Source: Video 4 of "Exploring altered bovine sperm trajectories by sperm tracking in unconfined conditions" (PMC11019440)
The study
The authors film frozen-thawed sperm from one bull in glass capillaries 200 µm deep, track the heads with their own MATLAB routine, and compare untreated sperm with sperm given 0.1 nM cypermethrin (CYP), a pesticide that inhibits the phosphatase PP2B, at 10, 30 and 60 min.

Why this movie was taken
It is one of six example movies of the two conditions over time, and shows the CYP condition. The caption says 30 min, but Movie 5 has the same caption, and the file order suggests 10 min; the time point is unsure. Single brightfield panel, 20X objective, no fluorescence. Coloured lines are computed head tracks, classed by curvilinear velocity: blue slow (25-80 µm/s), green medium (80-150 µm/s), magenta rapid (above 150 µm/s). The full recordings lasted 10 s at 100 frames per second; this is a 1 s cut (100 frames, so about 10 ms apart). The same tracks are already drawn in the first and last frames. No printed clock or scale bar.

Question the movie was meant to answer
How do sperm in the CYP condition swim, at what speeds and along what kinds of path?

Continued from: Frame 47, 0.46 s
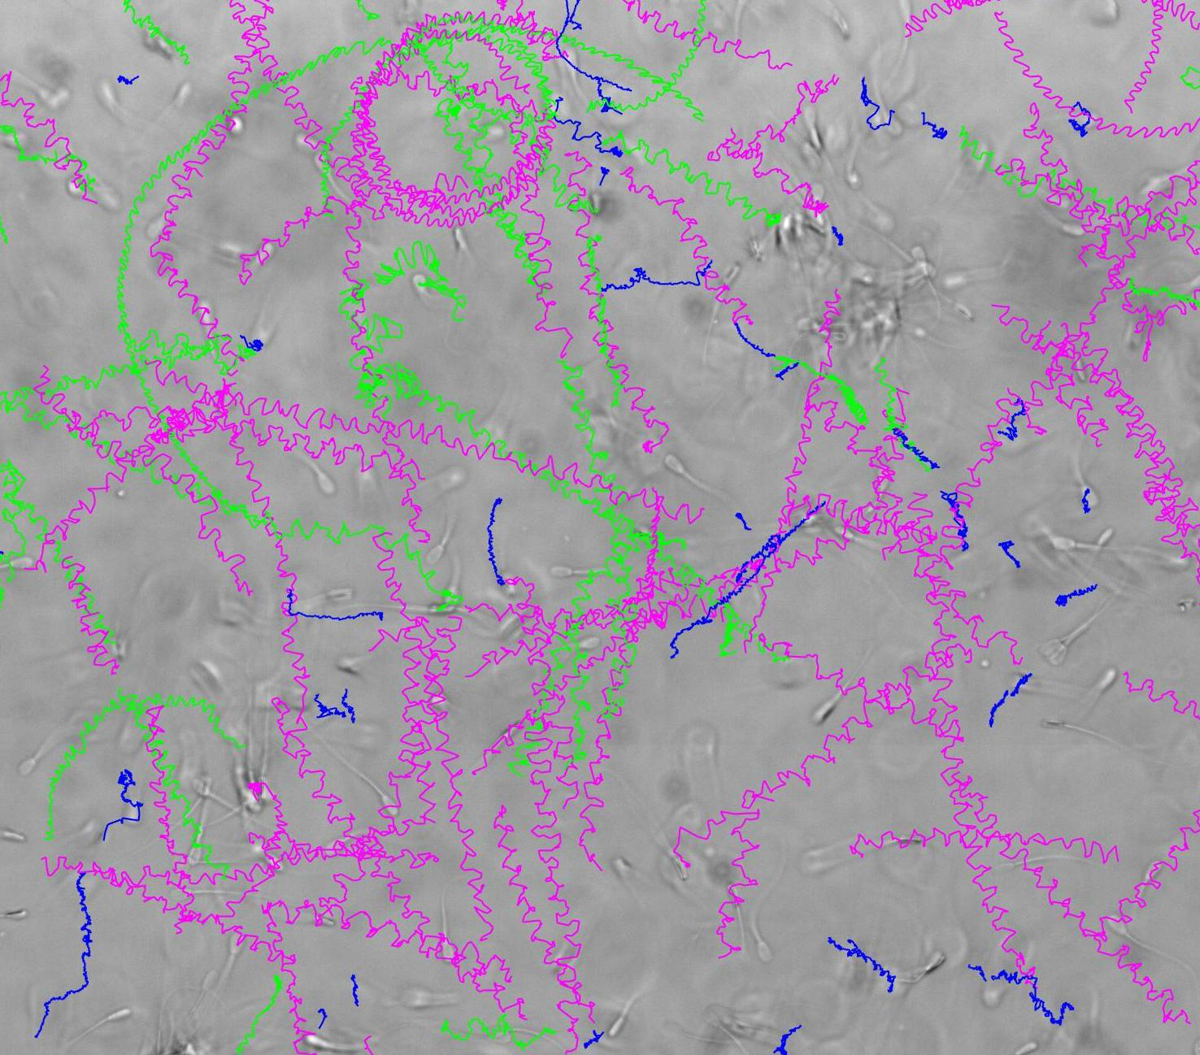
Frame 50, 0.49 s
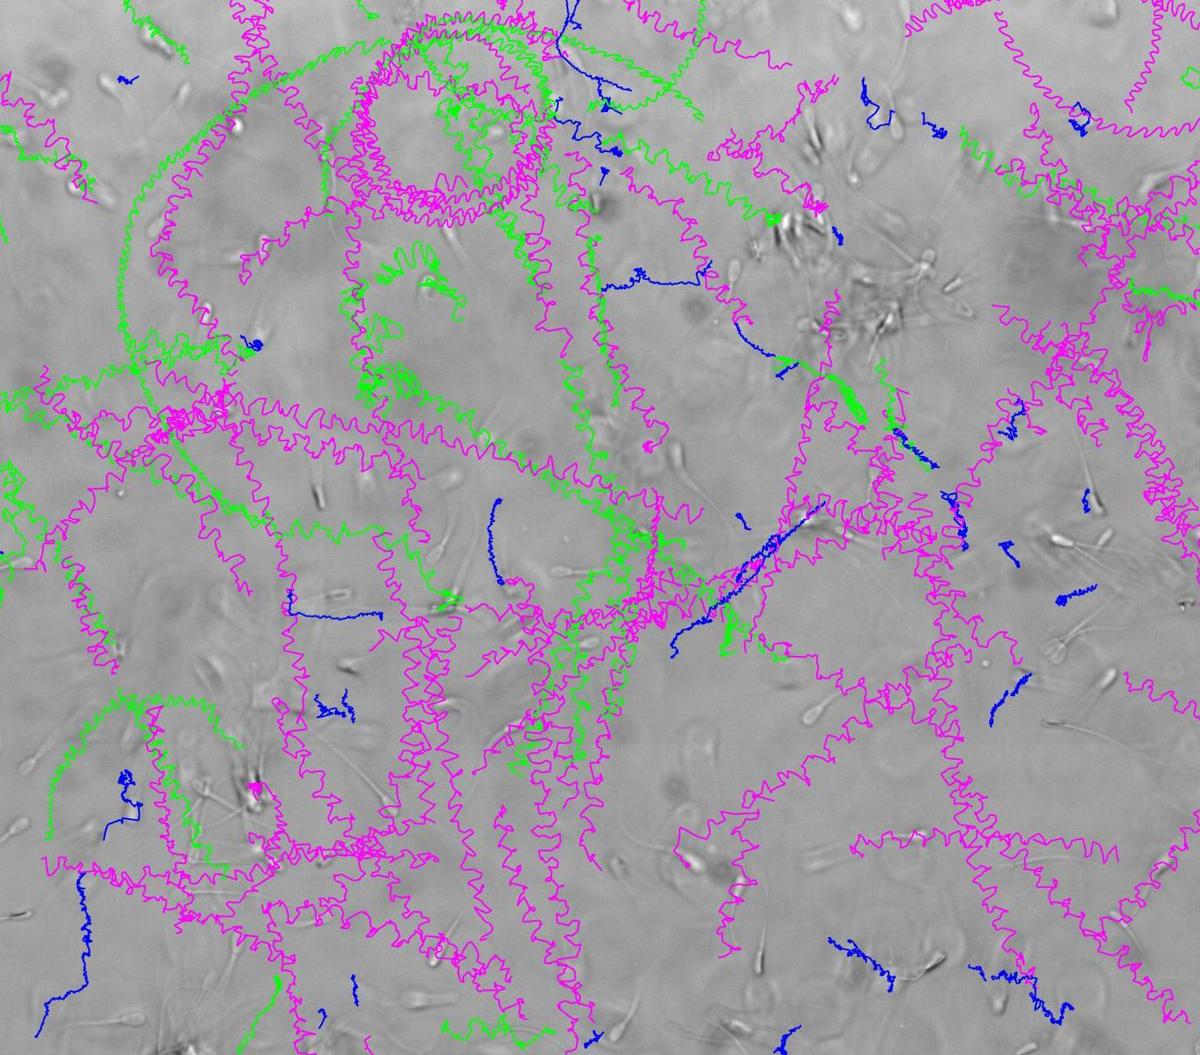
Sperm heads are turning quickly between edge-on and broadside, with little travel over these 30 ms. In the lower open area, one head is narrow and dark at 0.46 s, then broad and pale by 0.48-0.49 s as its axis swings closer to level. This is the swimmer that started below the large clump, and its previous dark, edge-on view near 0.39 s puts the cycle at about 70 ms, the same pace as before. Rocking remains possible.

Near the splayed cells, another sperm becomes clearer and advances less than a head length. Its head goes from broad and pale to narrower and darker as the tail comes into view, so it is probably turning while also changing depth or tilt.

One cell of the group with extended tails brightens and narrows without leaving its place, as it has done repeatedly. In the V-shaped pair below it, the heads stay fixed while one flagellum goes on bending. Held sperm therefore still beat. Any contribution from PP2B inhibition remains unresolved.

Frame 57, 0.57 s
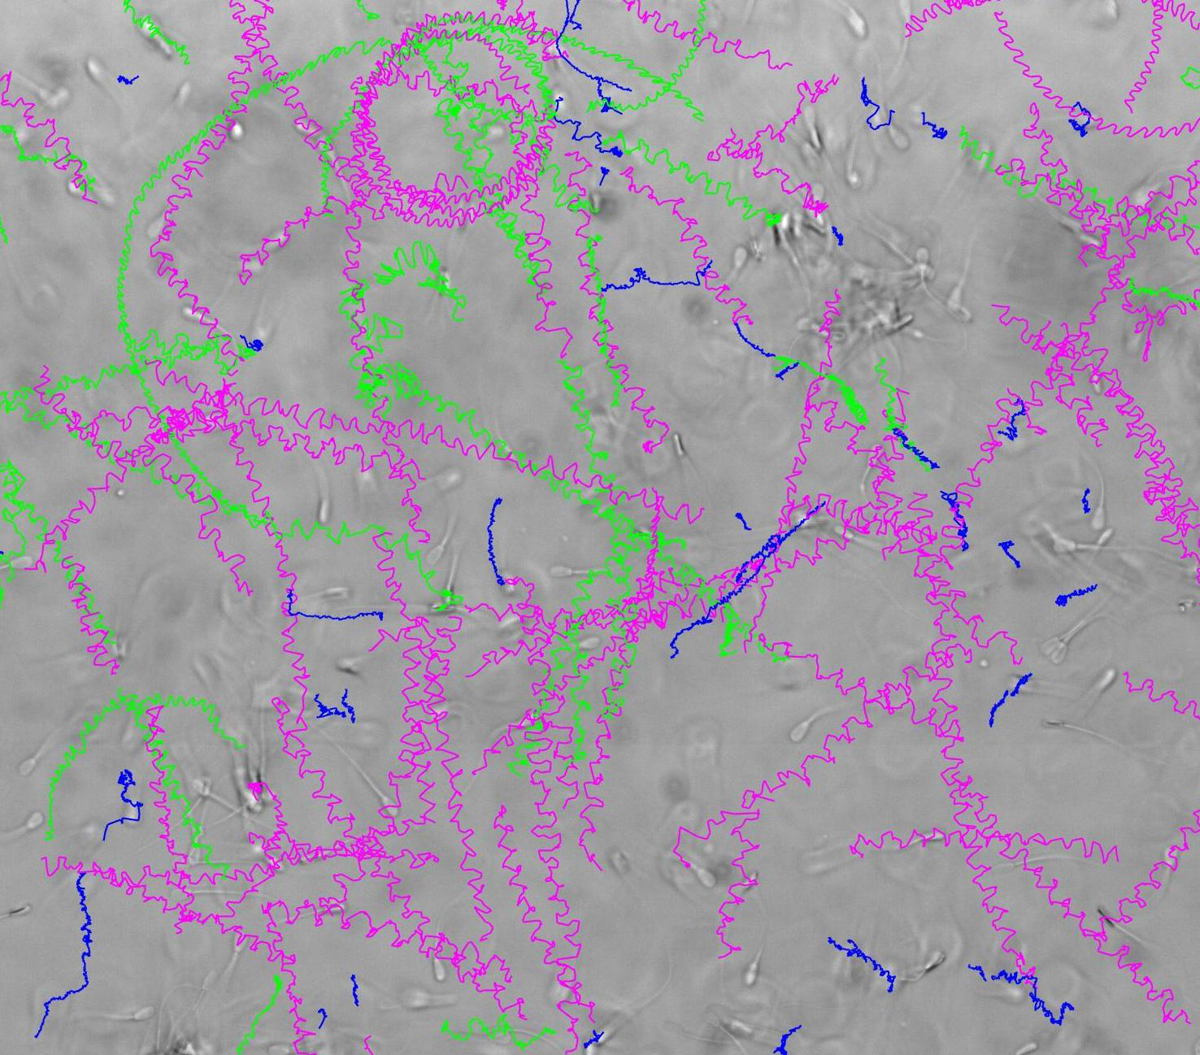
Flagellar beating is rocking or rolling held sperm as well as driving swimmers forward. One head in the splayed group is narrow and bright at 0.49 s, broad by about 0.52 s, narrow and bright again at 0.55 s, then broad at 0.57 s, without leaving its place. A steady cycle of roughly 50 ms makes self-driven beating more likely than nudging. Adhesion could thus limit travel while dynein activity continues.

A neighbour approaching that group advances a little over half a head length, its head broadening as the tail trails behind, so it is converting its beat into progress.

The cell on the outer side of the large clump swings upright by 0.52-0.53 s, tilts and narrows near 0.55 s, then turns upright again with its tail behind it. It gains about half a head length and begins to pass over a held sperm that juts from the clump, so it is slow rather than caught. The sperm on the clump's underside has now reached the clump's corner, about three head lengths from where it appeared near 0.08 s. Without a control, these differences cannot be tied to PP2B inhibition.

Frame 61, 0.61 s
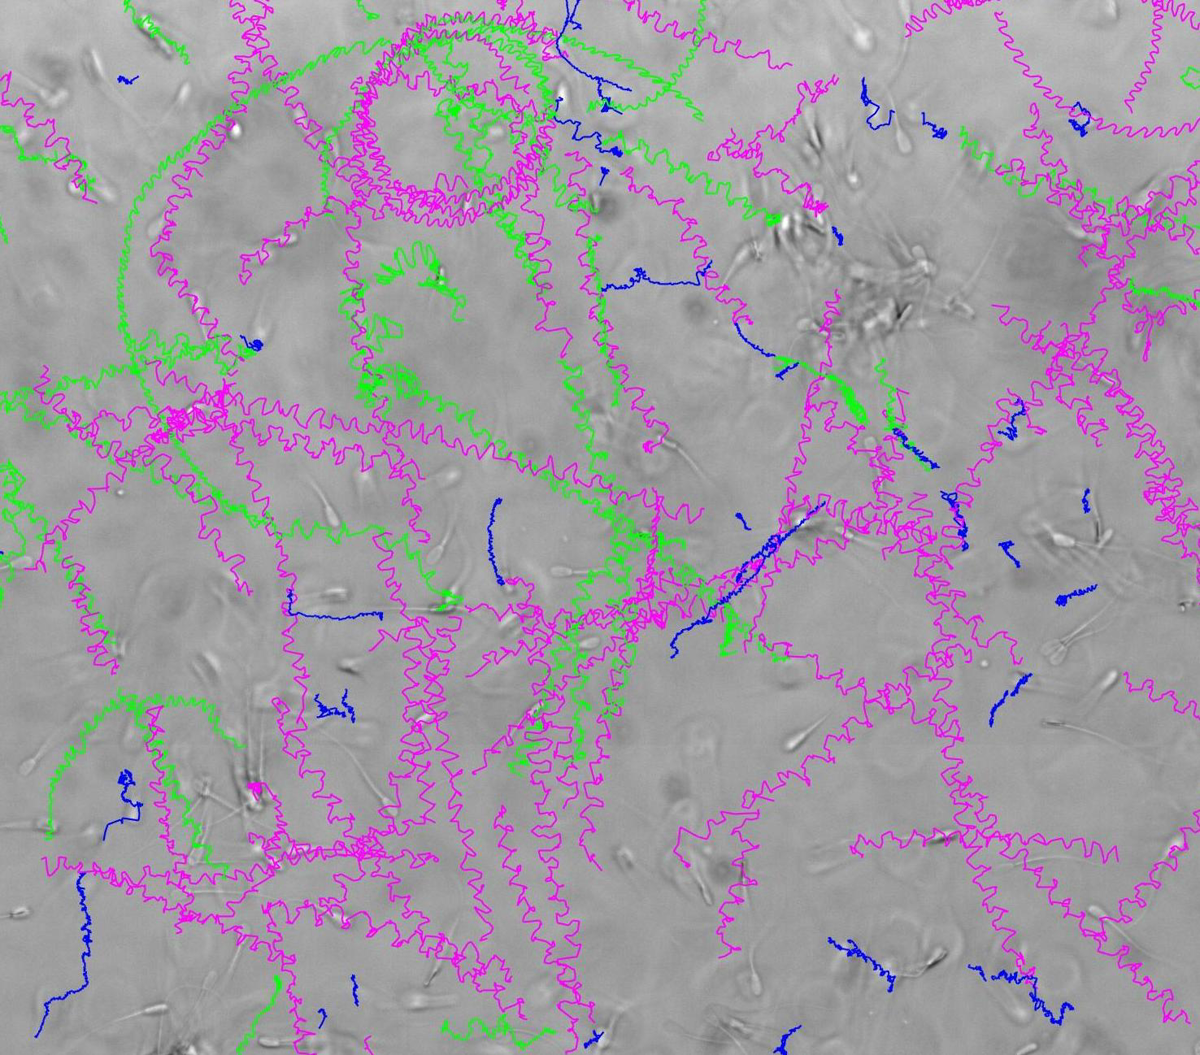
A sperm keeps beating as it slips past obstacles on the outer side of the large clump. Its head narrows and tilts while its flagellum, extended behind it at 0.57 s, bows outward by 0.59 s and points clear of the clump by 0.60 s. The head moves only about a third of a head length in this interval, but it continues an advance in the same direction, over the held sperm in its way. A sweeping tail behind a swaying head is what an ordinary beat looks like from above, so there is no need to suppose that the head is fixed.

In the splayed group, the held head flattens into a narrow, bright profile again near 0.60 s, about 50 ms after the last one, so its flagellar drive continues. The neighbour swimming toward it gains only about half a head length, mostly early on, while its head keeps turning and comes up to another held head. Contact or crowding may be slowing it, but a short pause within the beat cycle is equally possible. None of this identifies a PP2B effect.

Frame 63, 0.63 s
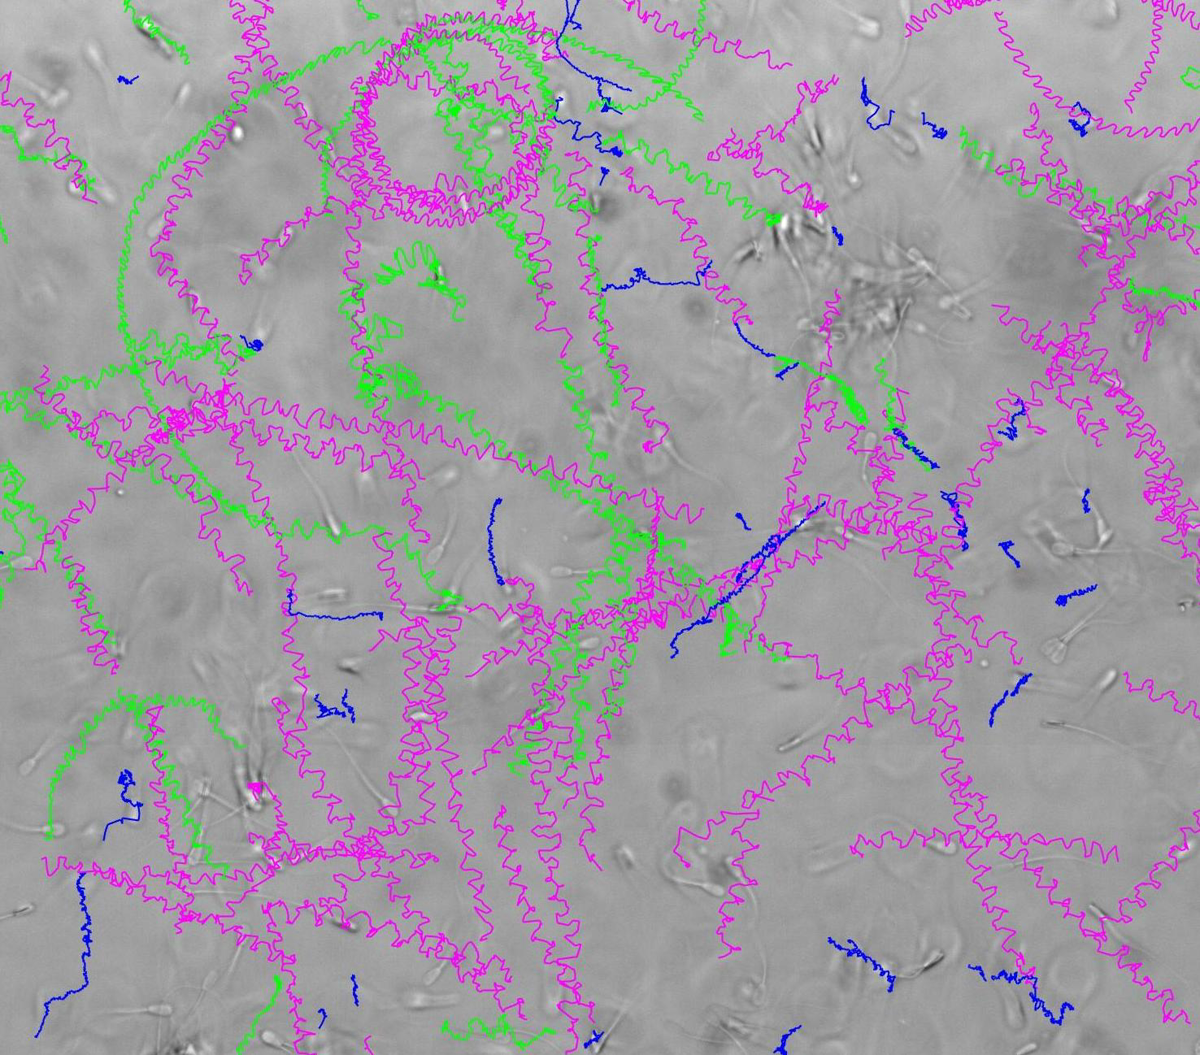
Several swimmers turn their flat heads within about 20 ms, each at a different phase of its own beat. In the lower open area, one head goes from broad and bright to narrow and dark within about 10 ms and stays edge-on, gaining well under half a head length. A sperm farther toward the lower edge also turns edge-on, while another between them does the reverse, broadening from a dark profile. Such opposite changes in close neighbours again point to separate flagellar drives, though a change of depth could alter each head's brightness.

In the splayed group, the held head, flat and bright at 0.60-0.61 s, is round and pale by 0.62-0.63 s. It has now alternated through several views at the same spot, which strengthens the case for a continuing beat in a held cell. The approaching swimmer's head now touches or overlaps its neighbour's. The heads of the V-shaped pair keep their place, but one of their flagella goes on bending out and back, so beating without travel is shared by at least two held cells. None of this separates rolling from rocking, or a PP2B effect from normal variation.

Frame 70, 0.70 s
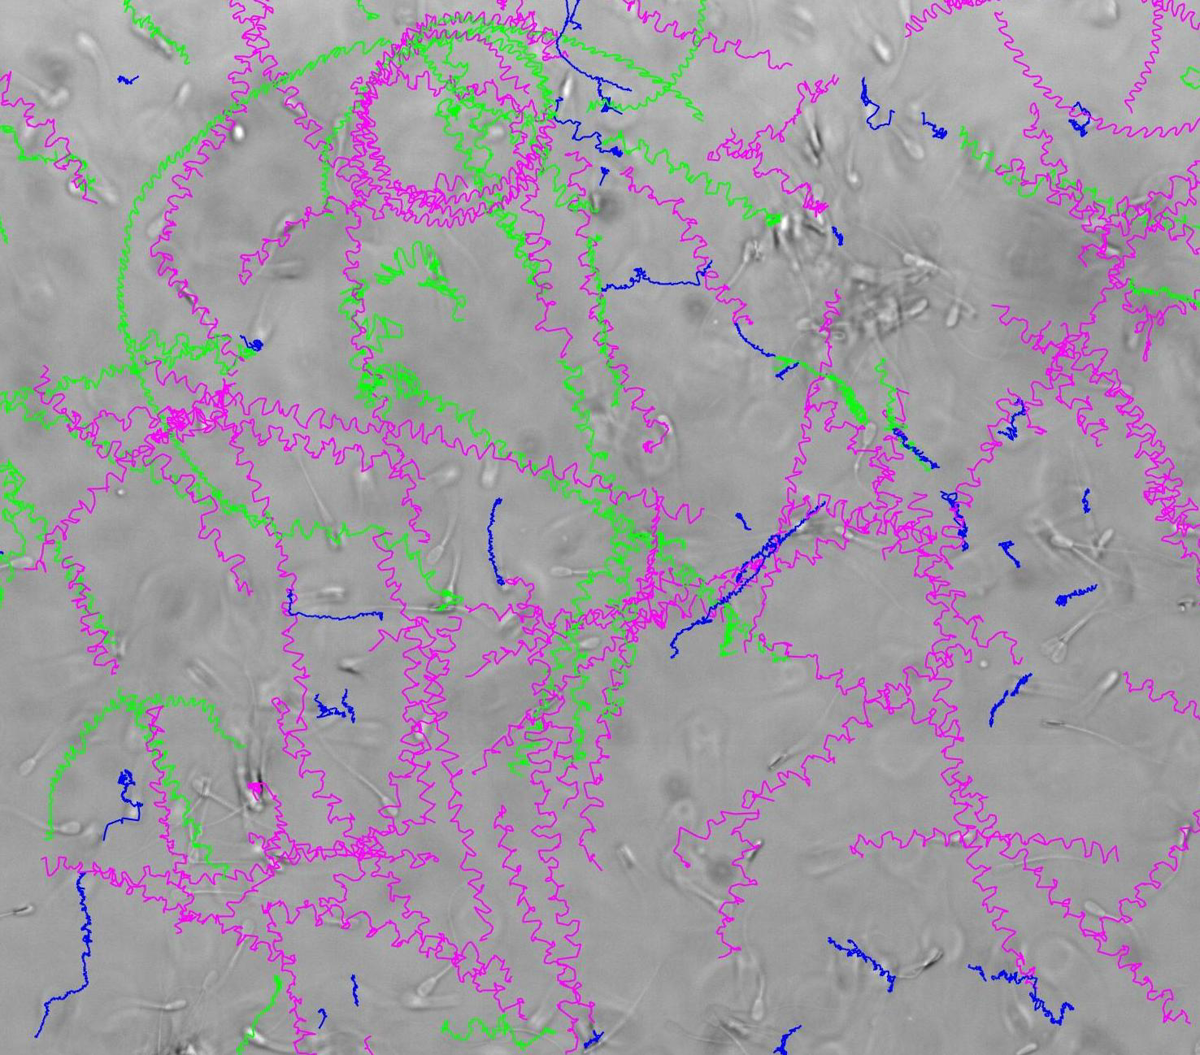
Flagellar beating completes another head-turning cycle. In the lower open area, one head is edge-on at 0.63 s, broad from 0.64 to 0.67 s, then narrow and bright at 0.68 s and dark by 0.69-0.70 s, a cycle of about 70 ms in which its body axis swings and returns while the head gains about three-quarters of a head length. The cell has kept this pace and direction since the start and is a steady swimmer. The broad view appears abruptly and the narrow one lingers, so the turn is probably uneven, which would suit rocking or intermittent rolling.

A sperm nearer the lower edge runs faster: it is edge-on at 0.63 s and again by 0.67-0.68 s, then broad at 0.69-0.70 s, a repeat of about 50 ms. The same difference appeared before 0.35 s, so each flagellum probably sets its own rhythm.

In the splayed group, the swimmer that has just arrived tilts its axis over a held head and gains less than half a head length, probably delayed by contact or crowding. Cypermethrin's contribution remains unresolved.

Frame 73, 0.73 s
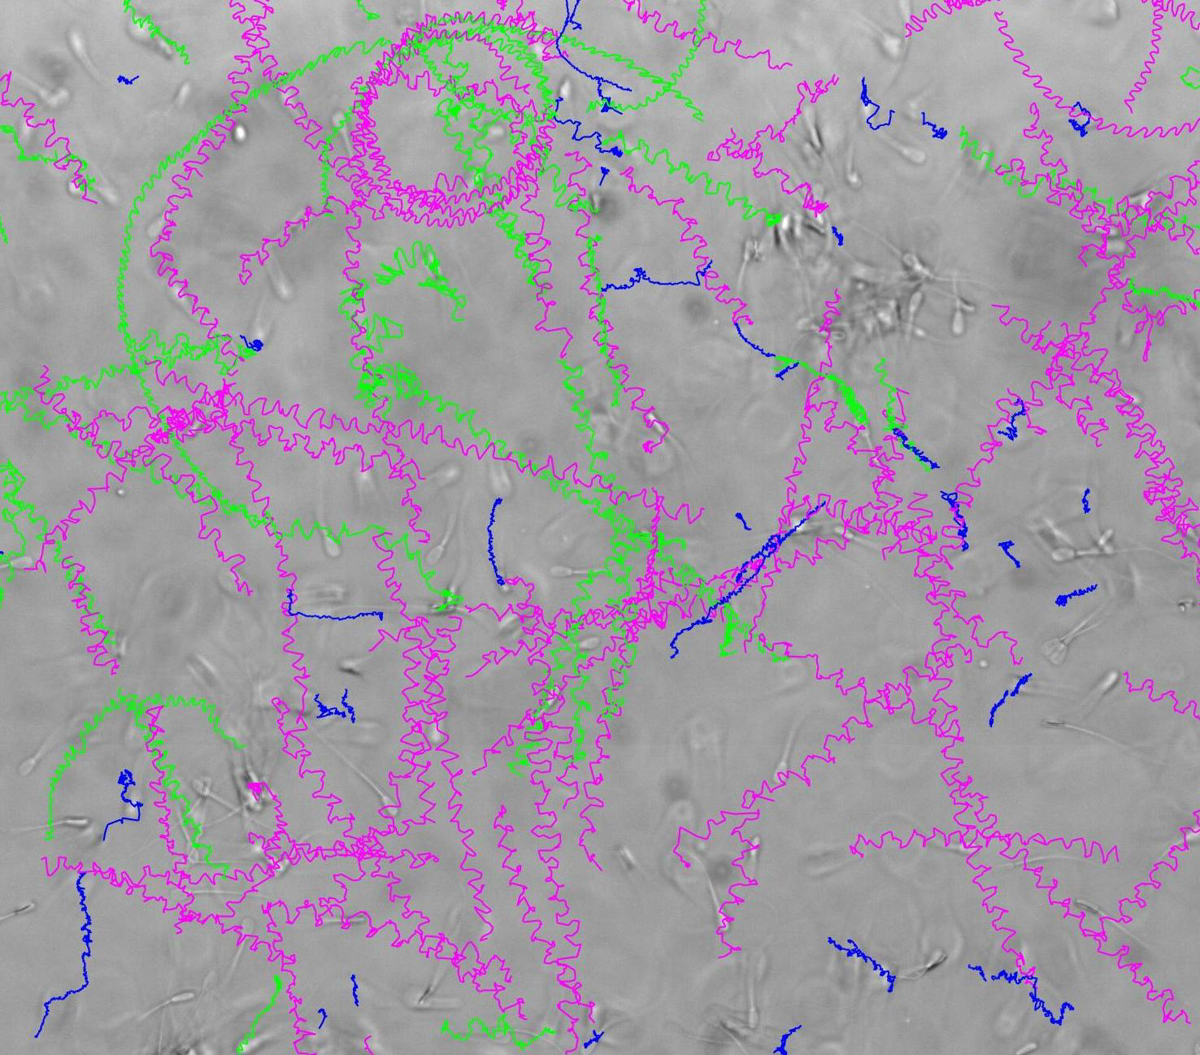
Two swimmers skirt the large clump, each beating on its own timing. The cell on its outer side, broad at 0.70 s, is edge-on and dark at 0.71 s, begins to reopen at 0.72 s and is broad again at 0.73 s. The edge-on view is brief, but its previous one came at about 0.65-0.66 s, so the full cycle is still 50-60 ms and only the narrow phase is short. A quick flick out and back fits rocking, though a fast half-roll would look the same at this sampling. The cell moves little in these 30 ms, but it has gained about one and a half head lengths since 0.49 s and has now passed most of the held sperm in its way.

At the clump's corner, the sperm that came along the underside now shows a broad head clear of the mass, with its tail still trailing beside it.

At the end of a thick, knotted medium-speed track, a head narrows in place. If it made that track, its speed class would largely reflect side-to-side swing, but the link is only a guess. One splayed-group head rounds up again on its regular cycle. PP2B's role remains unresolved.

